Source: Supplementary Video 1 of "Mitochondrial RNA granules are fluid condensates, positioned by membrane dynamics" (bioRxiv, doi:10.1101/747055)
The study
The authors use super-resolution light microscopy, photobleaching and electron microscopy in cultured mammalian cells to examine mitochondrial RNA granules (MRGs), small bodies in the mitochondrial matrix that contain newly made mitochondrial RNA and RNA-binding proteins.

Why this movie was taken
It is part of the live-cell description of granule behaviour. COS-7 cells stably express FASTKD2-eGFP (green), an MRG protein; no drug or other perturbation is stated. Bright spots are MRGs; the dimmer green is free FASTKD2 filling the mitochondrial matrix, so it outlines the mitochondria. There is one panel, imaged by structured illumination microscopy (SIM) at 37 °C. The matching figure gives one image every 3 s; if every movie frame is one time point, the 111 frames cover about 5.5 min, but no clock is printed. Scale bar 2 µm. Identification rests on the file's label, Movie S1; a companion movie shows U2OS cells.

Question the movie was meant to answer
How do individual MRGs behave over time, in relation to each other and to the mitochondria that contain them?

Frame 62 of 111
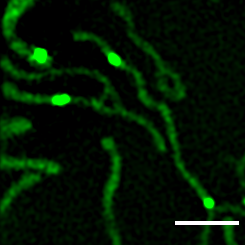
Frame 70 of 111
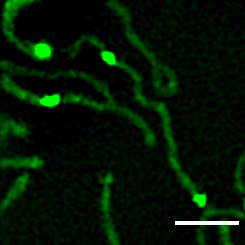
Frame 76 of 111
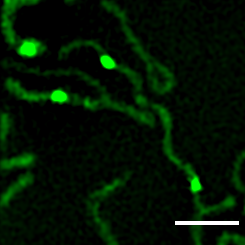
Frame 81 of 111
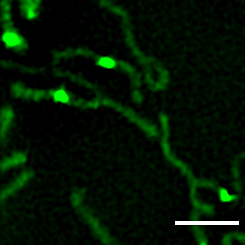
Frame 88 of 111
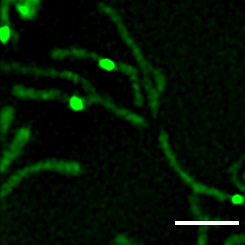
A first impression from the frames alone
An MRG is drawn into a bent thread around a branch corner and becomes compact again without visible loss. The frames show a compact granule become a thin bent thread about 0.7 µm long at frame 79. It is irregular or L-shaped in frames 81-82 and compact again inside the new branch by about frame 83. A solid-like aggregate should jam, break or keep its shape, while a freely flowing droplet this small should probably recover sooner. Inference: the granule is viscoelastic, and squeezing through a narrow neck acts as a natural rheology test. The tail points into the branch, as if the leading part were pulled in first, for example through a membrane or nucleoid tether. Movement during SIM acquisition could create part of the thread, although the odd shape lasts for several frames.

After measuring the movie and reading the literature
Granule's thread shape may be a motion smear
A mitochondrial RNA granule looks drawn out into a bent thread in one movie frame as it darts into a side branch, but the thread covers the path it was travelling, so this single event cannot show that it really stretched and sprang back.

The question cannot be settled from this movie: the raw phase images are not available, and the one comparison movie came out against the explanation I favour. This is one event, in one granule, and the thread is present in one frame.

The shape is in the pixels. As a side branch appears beside the long tubule, its compact granule becomes a bent thread 0.78 µm long in frame 79, then a notched or L-shaped blob in frames 80-82, and is compact in frame 83.

The thread lies along the granule's path. It starts at the frame-78 position and ends just short of the frame-80 position, about 25 px away, in this granule's fastest run. Irregularity stops when movement stops. Each image is rebuilt from 15 successive exposures, and a published study shows this method inventing a mitochondrial branch from movement. In this movie all 5 of the fastest measurements, from two granules, are irregular, against about 4% of slow ones.

Several results go the other way. Only 1 of those 5 is a thread. In Movie S2, 0 of 8 equally fast measurements of one granule are irregular, though its frame rate may differ. At a looser speed cut without this event, fast and slow medians do not differ, and elongation does not follow speed. Simulated movements often break into fringed pieces. A static thread fits frame 79 slightly better than a moving spot, but the same model wrongly preferred a static thread for a simulated moving spot, so this carries little weight. I put smearing as the main cause at about 50% and brief real stretching at about 35%.

The further claims are not supported. No narrow neck was resolved: branch and parent are equally wide. Conservation cannot be judged, because much of the granule is saturated and its visible signal is about 20% lower afterwards, against 3-6% in two other granules. 'Slow recovery' covers frames in which the granule is still moving, and the time base is uncertain threefold.

The source paper does not describe the event. Fig. 2e follows other granules and skips from 60 to 90 s; fusion, splitting and photobleaching already support fluid granules. Carriage into new tubules is known for DNA nucleoids. What is seen is a thread-like image along a travel path; its cause, and any material property, are untested.

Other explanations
1. Real brief stretching of a soft granule, possibly with smear added: about 35%. For: smooth single thread; equally fast Movie S2 granule not distorted in 8 of 8 measurements; static thread fits slightly better; the paper's FRAP and fusion data argue the granules are fluid. Against: 1 frame, 1 event; coincides with the travel path; clipped brightness; no narrow neck resolved.
2. Viscoelastic body with slow recovery, a natural rheology test (first reader): about 5%. Against: the 'recovery' frames 80-82 are those in which the granule is still moving; time base uncertain threefold; no neck; nothing here separates a liquid from a viscoelastic body.
3. Temporary splitting into particles strung along the branch: about 5%. For: splitting is reported in Supp. Fig. 7b; faint second lobe in frame 80. Against: one connected object in frame 79, one compact spot from 83.
4. Bright free matrix protein or overlapping tubule: about 5%. Against: the branch in frames 81-86 has ordinary dim brightness.
5. Duplicate or spliced frames: no sign; frame differences are continuous.

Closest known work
Nearest for the artefact: PMC11621023 (passages opened). Same: 15-image 3D-SIM of live mitochondria; conventional reconstruction showed a false tubule branch from a tubule moving during acquisition. Differs: matrix label, not a granule, and they had raw frames to prove it.
Nearest for the biology: PMC7478960 (passages opened). Same: matrix bodies (DNA nucleoids) carried into thin new tubules by KIF5B-driven tubulation; 88% ended at the tip; one waited where a tubule thinned. Differs: TFAM-labelled nucleoids, no granule stretching in the passages read.
PMC8514506 (passages opened): shear relaxation sets fusion of condensate droplets in vitro. Differs: purified micrometre droplets.
PMC10191439 (abstract only): stress granules are non-spherical and viscoelastic.
The peer-reviewed source paper was not found in the searches.
Left as new: only the unproven possibility that an RNA granule itself stretches during such transport.

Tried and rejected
Clipped-Gaussian fits to recover brightness under saturation: unstable, some locked on the scale bar; not used for conservation.
Speed versus elongation: no correlation, partly because the fusing doublet is long while slow; solidity was more useful.
SIM model comparison: rejected as a decider. Of three simulated moving spots, the correct model won clearly once (10.8 against 31.0), tied once (27.7 against 27.4) and lost once (23.6 against 19.8); one simulated static object was correctly identified (8.6 against 14.0), but it had not met the thread-shape criterion.
Neck test: parent and branch equally wide; came out against a resolved neck.
Rate calibration from Fig. 2e: conflicting time bases.

